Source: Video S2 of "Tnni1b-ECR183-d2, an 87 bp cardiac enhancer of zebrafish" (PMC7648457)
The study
The authors compare zebrafish and human genomes to look for short conserved non-coding DNA near the troponin gene tnni1b, then test whether the candidate fragments can switch on a reporter gene in zebrafish embryos and in cultured cells.

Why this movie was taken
It shows a live embryo at 48 hours post-fertilization (hpf), in lateral view. It was injected at the one-cell stage with tol2 transposase mRNA and a plasmid in which an 87 bp candidate fragment (tnni1b-ECR183-d2) and the minimal E1b promoter control GFP. Green reports cells where the construct is active; expression after such injection is transient. The single panel shows green signal together with a yellow-toned transmitted-light view of the embryo. Embryos were kept in phenylthiourea to reduce pigment and viewed on a Leica 205C fluorescence microscope; the paper says black dots are impurities on the lens. Companion videos show 24 and 72 hpf. Frame interval, playback speed and scale are not given; no clock or scale bar is visible in the frames supplied.

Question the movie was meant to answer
Does this fragment drive GFP in the embryo at this stage, and if so, where?

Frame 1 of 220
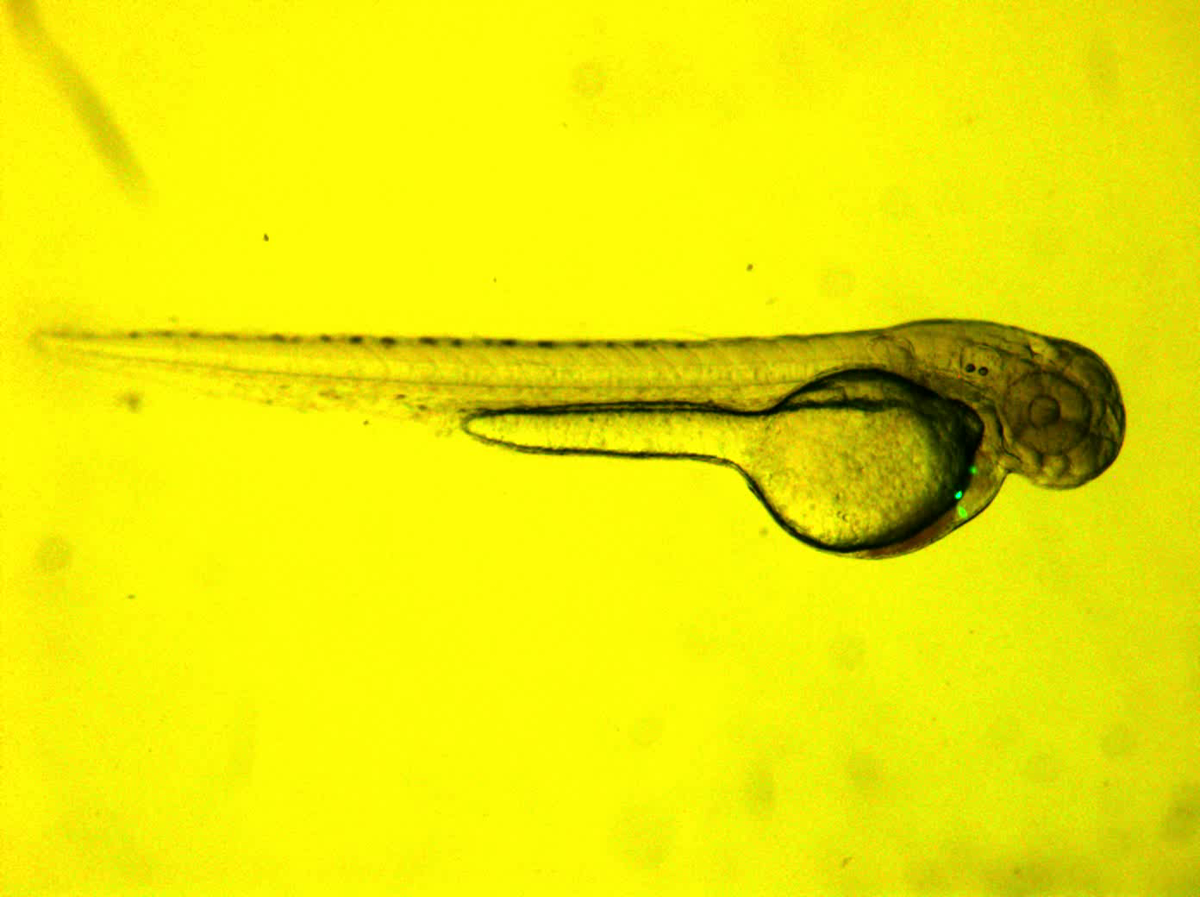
At 48 hours the embryo already relies on a looped, two-chambered heart. Venous blood spreads over the front and underside of the yolk, enters the atrium and passes to the ventricle, which pumps it toward the gill arches and body. Each beat depends on cardiomyocyte sarcomeres, where calcium relieves the block that troponin I places on actin–myosin interaction. tnni1b encodes one such troponin I, and the experiment asks whether an 87 bp conserved sequence near it carries enough binding information for transcription factors to switch on GFP through E1b, a promoter that does little alone.

Here GFP marks only three small foci, all in the pericardial region between the anterior yolk and the head, where the heart lies. I see none in the trunk somites, brain or eye, so the activity looks regionally restricted in this embryo. Having so few positive cells fits mosaic inheritance of injected DNA: a silent cell may simply lack the construct. Pooled blood darkens the neighbouring ventral yolk, consistent with the venous inflow route to the heart.

The foci are probably cardiomyocytes, but a still image cannot exclude pericardial, yolk-surface or skin cells. Displacement in rhythm with the heartbeat would tie them to the heart wall, though not by itself to muscle.

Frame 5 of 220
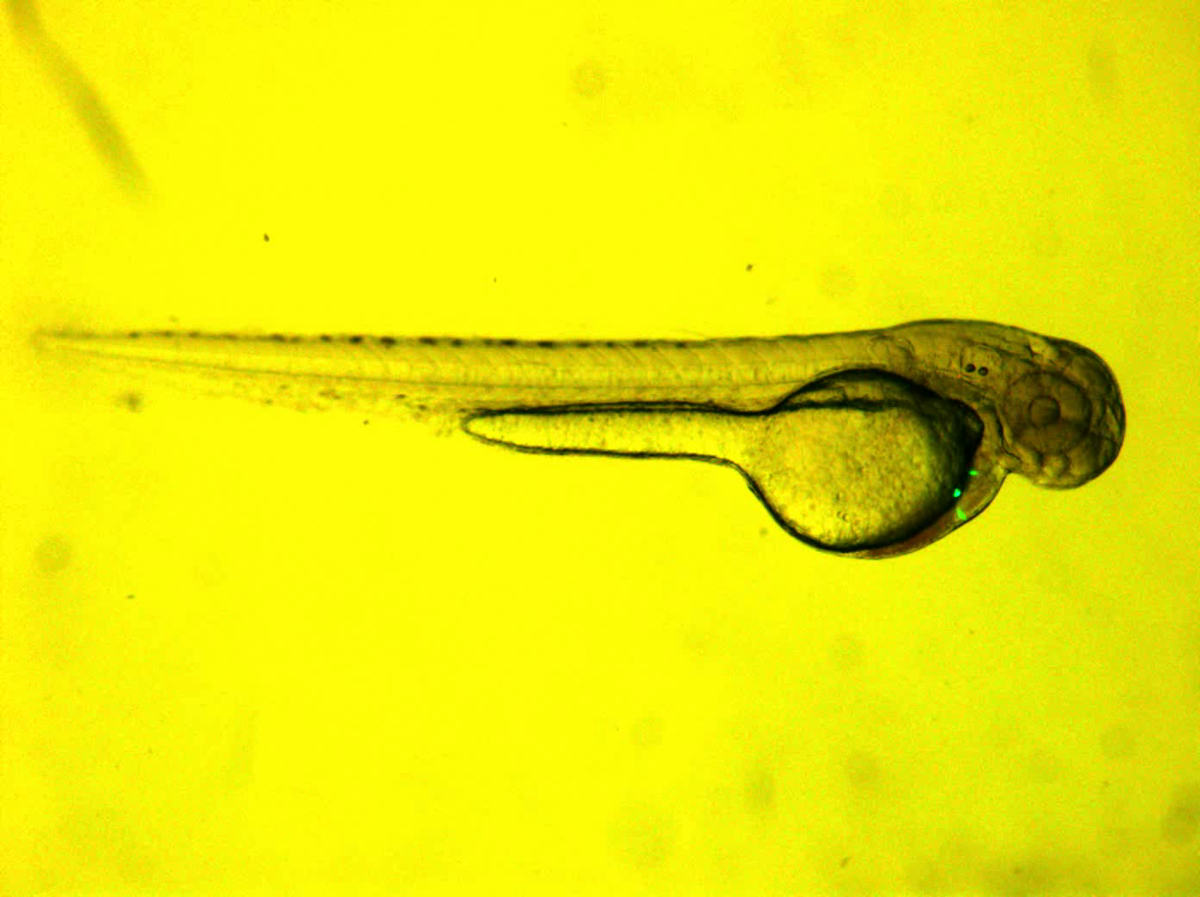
The heart wall is deforming, and the GFP-positive cells move with it. Head, otoliths and yolk outline stay put, yet the two foci nearer the head end of the row draw together by about a tenth while the middle and most ventral foci separate by about a quarter. The upper cell flattens and the ventral one becomes slightly more tilted. Such unequal displacement means local tissue strain rather than embryo drift, and makes stationary skin or yolk-surface cells unlikely.

A chamber beside the row is probably filling. Blood tint deepens most at its ventral end, next to the venous pool under the yolk, and hardly changes dorsal to the upper cell. Blood entering from the venous side would do this, as expected of an atrium, but overlapping walls keep that a guess.

The shape changes probably reflect stretching or rotation, since GFP synthesis and loss are far slower than a heartbeat. Cardiomyocytes are now the better guess, although endocardial cells or pericardium pulled by the heart would also move. A repeated cycle is still needed to establish rhythm.

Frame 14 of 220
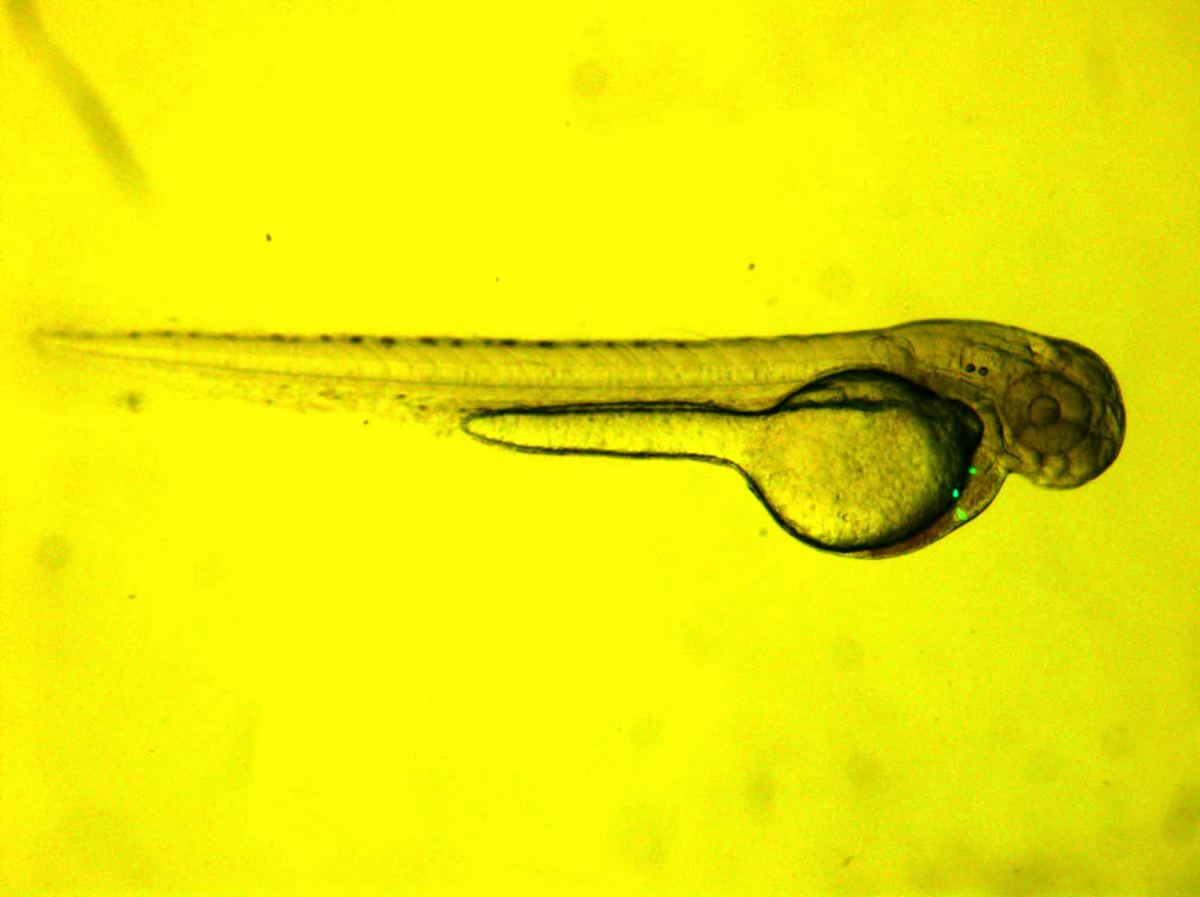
The heart now seems to fill in one part while it empties in another. Blood darkens the chamber beside the GFP-positive cells out toward the front of the pericardial region, while the part dorsal to the cell nearest the head, dark until now, turns paler. Neighbouring chambers working in turn would do this. The filling one began to darken next to the venous pool, as an atrium would, and the clearing one lies toward the gill arches, where a ventricle sends its blood. Overlap in this lateral view leaves that assignment uncertain.

The wall between the upper two cells lengthens by about a tenth. The cell nearest the head, flattened before, is rounder again and the middle cell has narrowed, while the ventral cell barely shifts and the eye and otoliths stay still. This reversal strengthens the link to a beating wall, but one reversal does not establish a rhythm, and whole beats could have passed unseen between these images.

The same three cells remain bright. A faint speck of signal now shows just dorsal to the middle cell, too soon for new GFP, so it is either a dim cell or part of the middle cell brought into view. Whether the cells contract themselves or are carried by neighbouring muscle remains open.

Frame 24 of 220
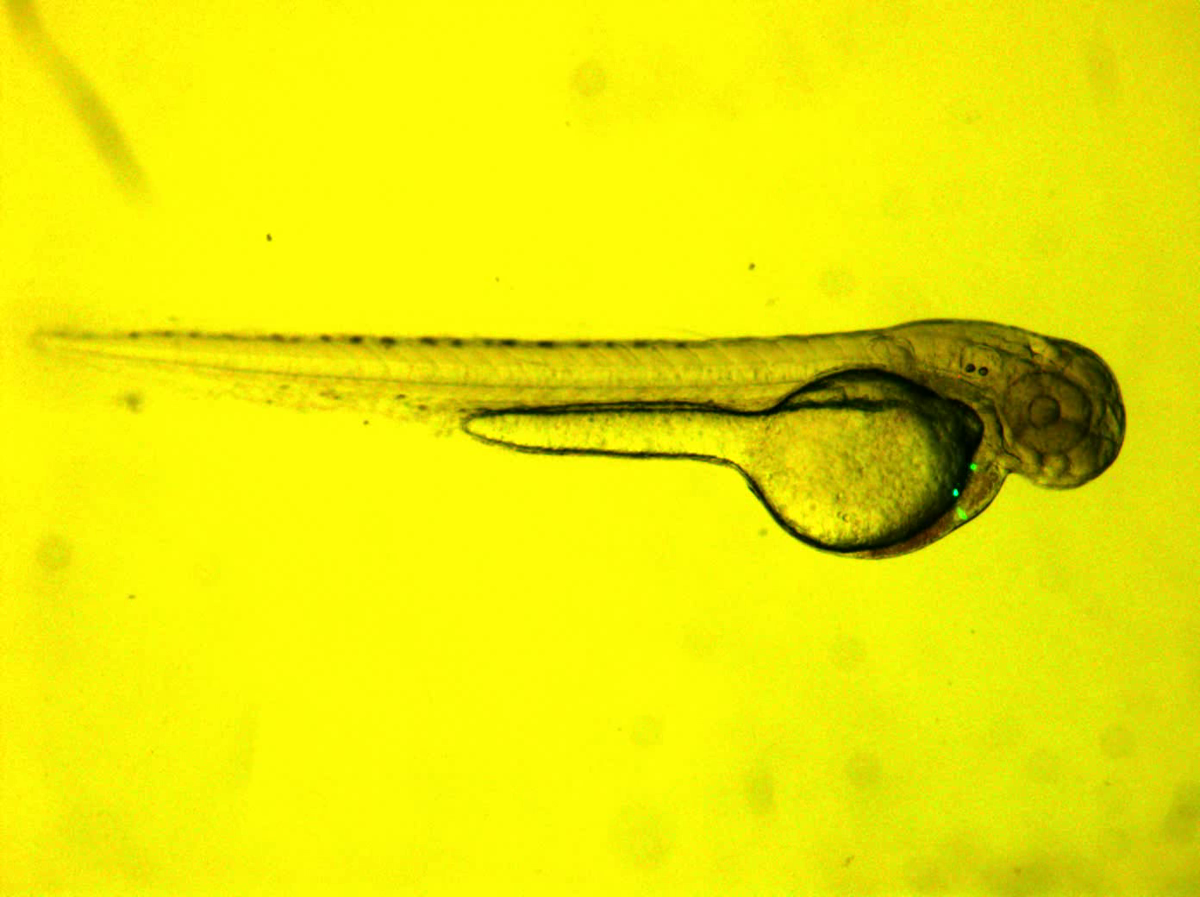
The heart wall is deforming unevenly again, probably because the dorsal part of the heart is still contracting. The GFP-positive cell nearest the head moves dorsally and widens its gap from the middle cell by about a tenth, while the middle and ventral cells keep the same spacing and the eye, otoliths and yolk edge hold still. The strain is therefore concentrated between the upper two cells.

Blood tint thins further dorsal to the upper cell, toward the gill arches, while the chamber beside the lower cells stays about as dark as before. Filling of that chamber therefore explains this stretch poorly. A ventricle that shortens as it expels blood could draw its junction with the full atrium dorsally and carry the upper cell with it, but turning of the looped heart could give the same look.

The upper cell has now been both nearer to and farther from the middle one, which favours attachment to moving heart tissue. It sits beside the border between the two blood-filled parts, so it may lie near the atrioventricular canal; that is a guess. The less mobile middle and ventral cells could lie in a more anchored part of the wall, or in pericardium.

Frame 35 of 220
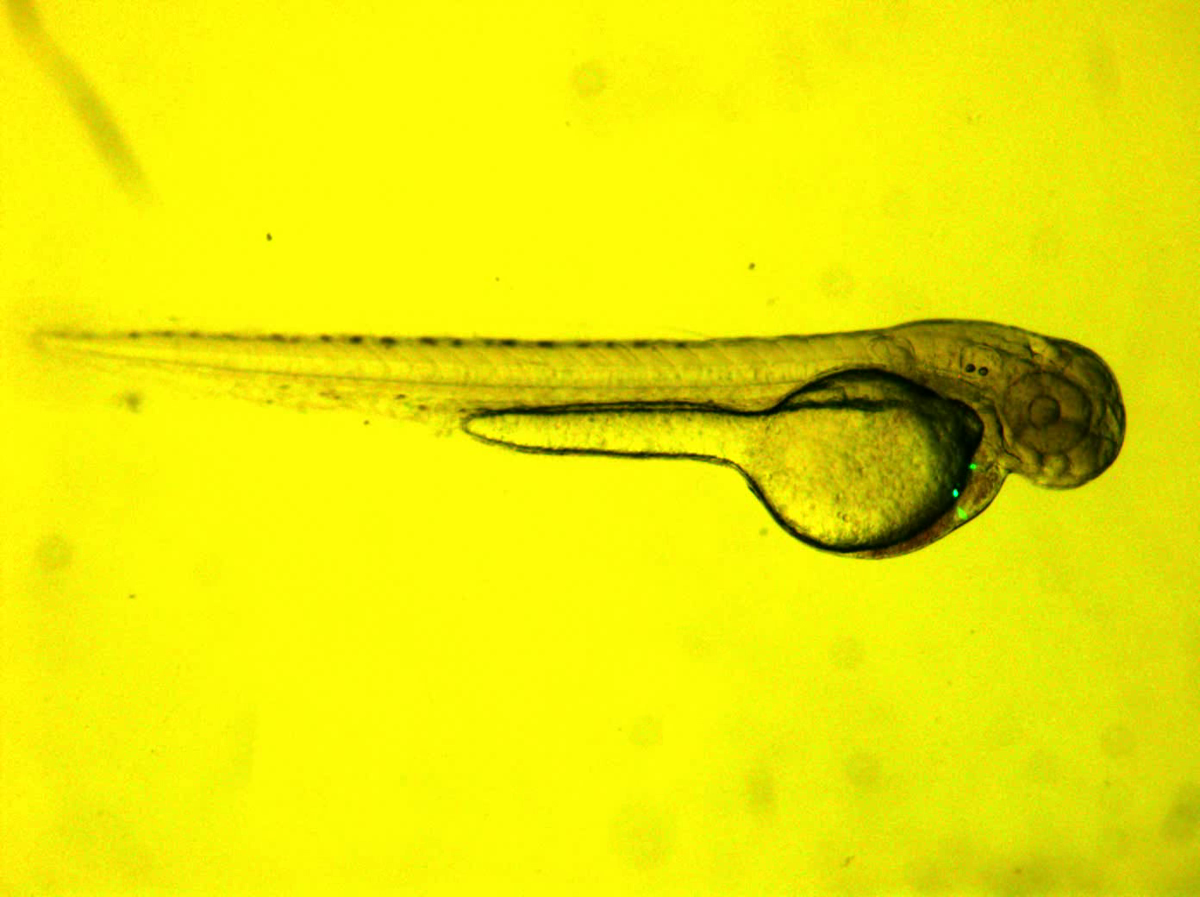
The heart has probably begun to empty the chamber beside the GFP-positive cells, starting from its venous end. Blood tint clears next to the ventral cell while the rest of the chamber stays dark toward the head, and the part dorsal to the upper cell begins to darken again. In other zebrafish embryos, excitation runs from the sinus venosus toward the outflow tract (PMC8371477), so an atrium would be expected to shorten first at its inflow end and push blood toward the ventricle. The chamber could instead have swung away from the yolk, and overlap prevents a firm choice.

The cell nearest the head returns to a flattened outline, as it had early in the movie, while its gap to the middle cell hardly changes. The first flattening came as the two cells drew closer; this time the cell is probably squeezed or turned locally. Flattened, rounded and now flattened again strengthens attachment to the heart, although the beat rate stays unknown. The middle cell keeps its shape and the ventral cell moves only slightly toward it.

The same three cells stay bright, so the change is mechanical. Passive stretching and self-contraction remain indistinguishable.

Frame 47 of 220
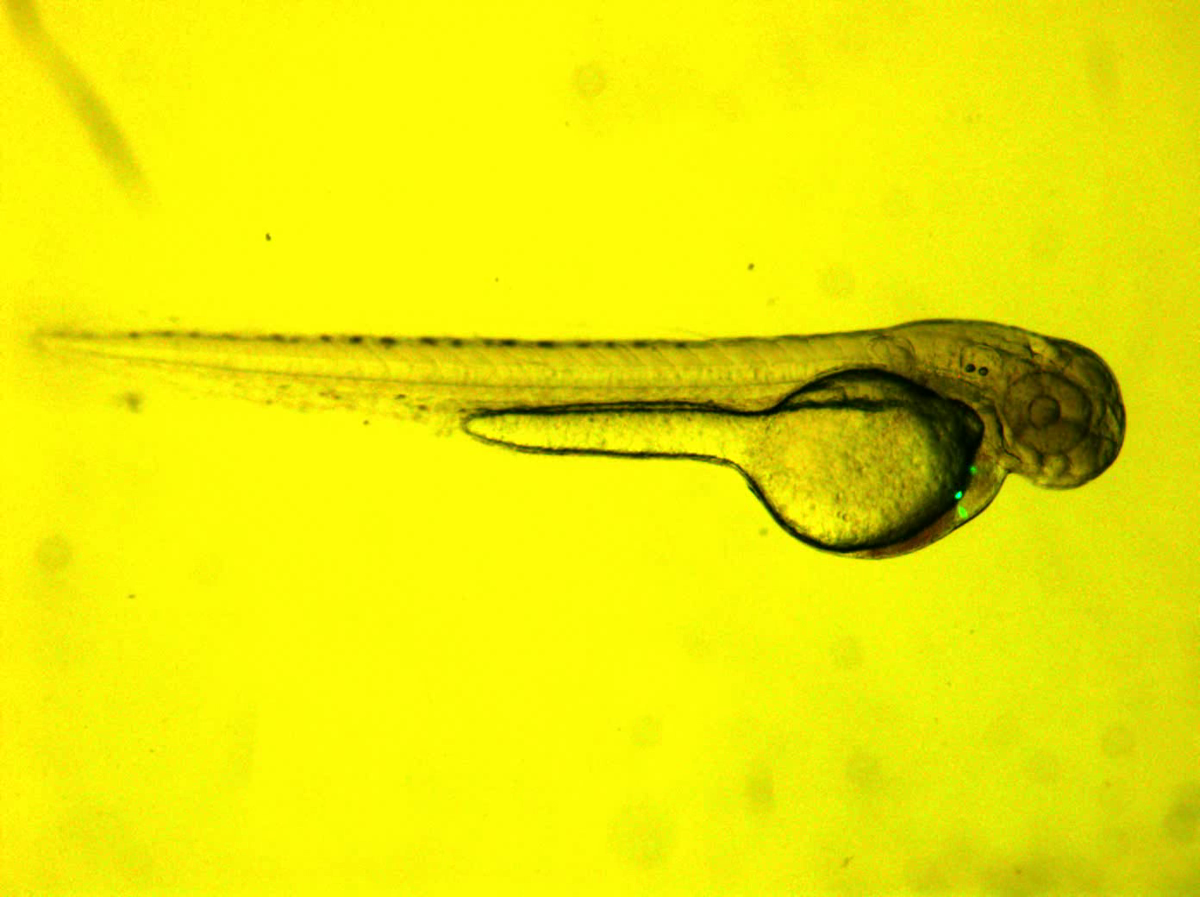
The heart has probably emptied the chamber beside the GFP-positive cells, completing the clearing that began at its venous end. The dense blood on the head side of the row is gone, while the part dorsal to the upper cell, toward the gill arches, is darker. Blood leaving one part as the other fills is what atrial contraction into a ventricle would produce. The wall shortens with it: the cell nearest the head moves ventrally, the middle one moves off the yolk edge, the upper gap closes by about a tenth and the lower by nearly a fifth. Twisting of the looped heart could also foreshorten the row.

The heart is now back in the state of the first image, with a pale chamber and both gaps within about 1% of their opening lengths. This first return to the starting pose fits a cyclic beat, although images from different beats may be combined.

The middle and ventral cells also draw together, so my suggestion that they are anchored or pericardial looks weaker. The cell nearest the head is rounder and dimmer, probably because blood now covers it or it has left focus; GFP turnover is too slow to explain this. The same three cells stay bright, and the faint speck by the middle one is no longer visible.

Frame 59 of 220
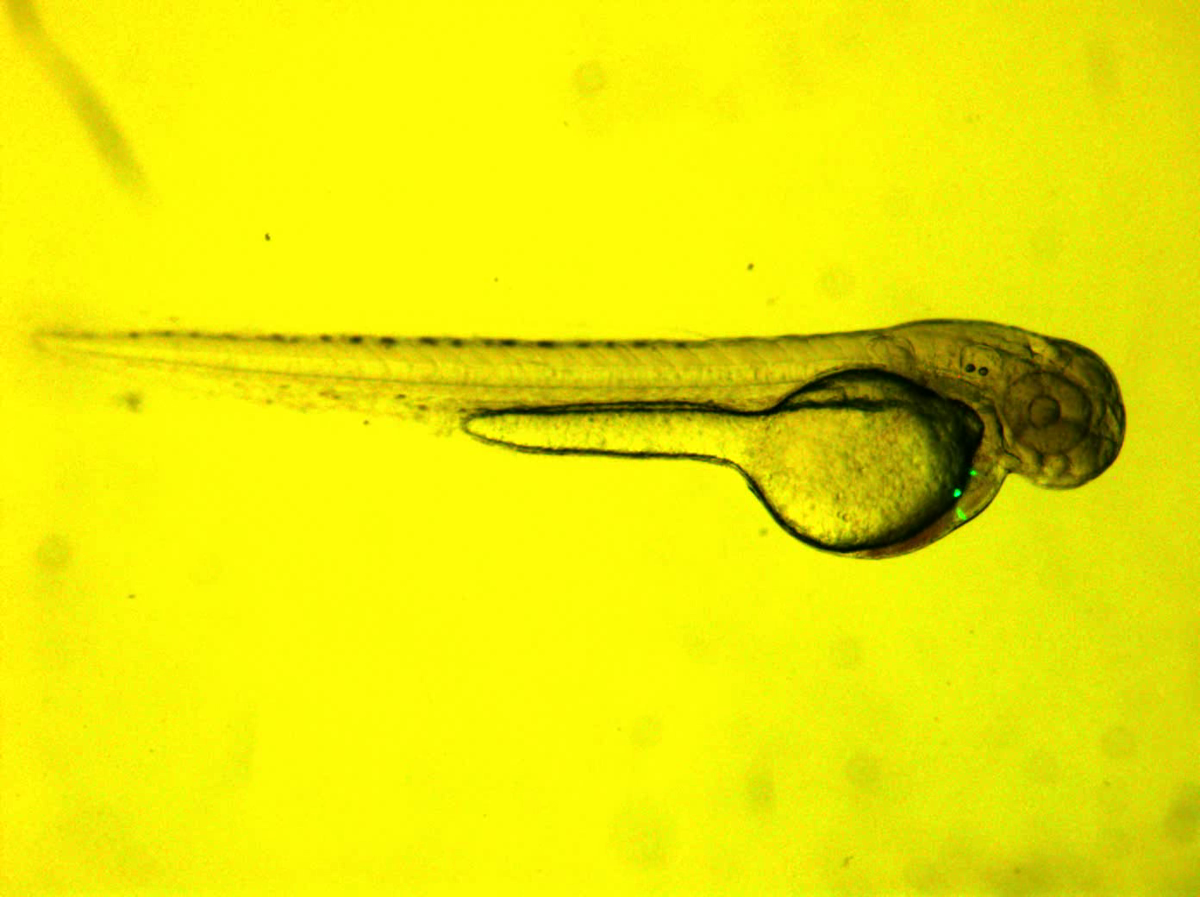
The heart has returned to a second configuration seen near the start of the movie, so the deformation looks cyclic, as expected of a heartbeat. The GFP-positive cell nearest the head moves ventrally and flattens while the middle cell shifts dorsally, closing their gap by roughly a tenth. The middle and ventral cells separate by about a quarter, and the ventral one narrows and tilts. Recurrence of this combined pattern, with the head still, is stronger evidence for coupling to heart motion than one cell's changing shape, although beat rate remains unknown.

The chamber beside the row has probably begun refilling from its venous end: blood tint returns mainly near the ventral cell, while the part dorsal to the upper cell stays dark. Blood there has not yet left, so the refill more likely comes from the venous pool than from the dorsal part, which again suits an atrium. One wall segment can shorten while its neighbour is stretched as contraction passes through the looped heart, but rotation would look similar.

The upper cell is also crisp and bright again, supporting blood cover or defocus as the cause of its earlier dimming. Cardiomyocyte identity is still inferred.

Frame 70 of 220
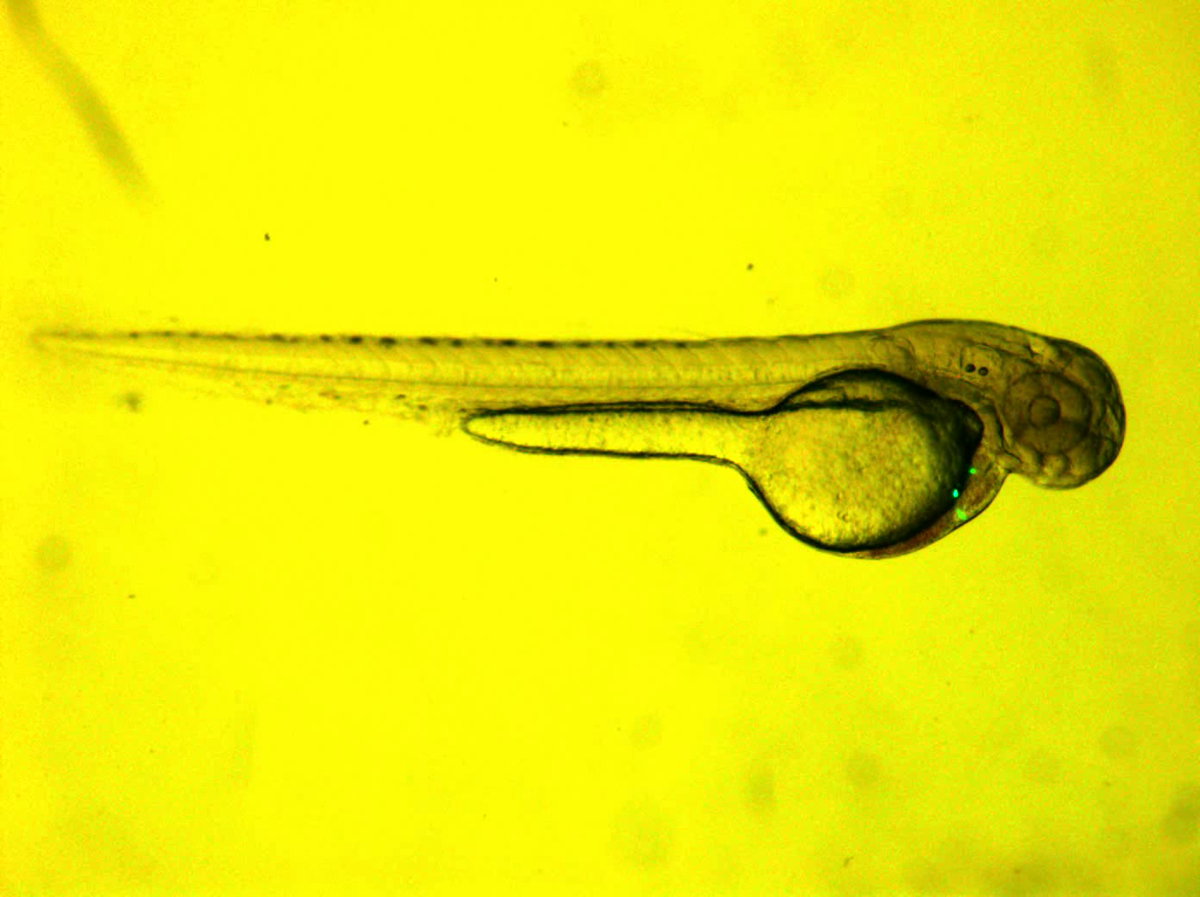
The chamber beside the GFP-positive cells is probably filling while the part of the heart dorsal to them empties. Blood tint deepens and broadens across the pericardial region on the head side of the row, and the dark tint dorsal to the upper cell fades. Together these fit an atrium that refills as the ventricle ejects, although overlap leaves the chambers unproven. The upper and middle cells move apart by nearly a tenth and the middle cell narrows, but its distance to the ventral cell hardly changes and the head stays still.

The same sequence appeared early in the movie: the upper pair drew close, then reopened as the middle cell narrowed and blood darkened the chamber. Configurations recurring in the same order make cyclic heart motion more convincing than a single repeated pose, though unseen beats prevent reading a period from it. Relaxing cardiomyocytes would let inflowing blood stretch the wall, and a narrowed cell could be stretched or turned edge-on. Endocardial cells lining that wall would be carried similarly, so cell type remains open.

The faint speck dorsal to the middle cell shows again, as in the earlier matching pose.

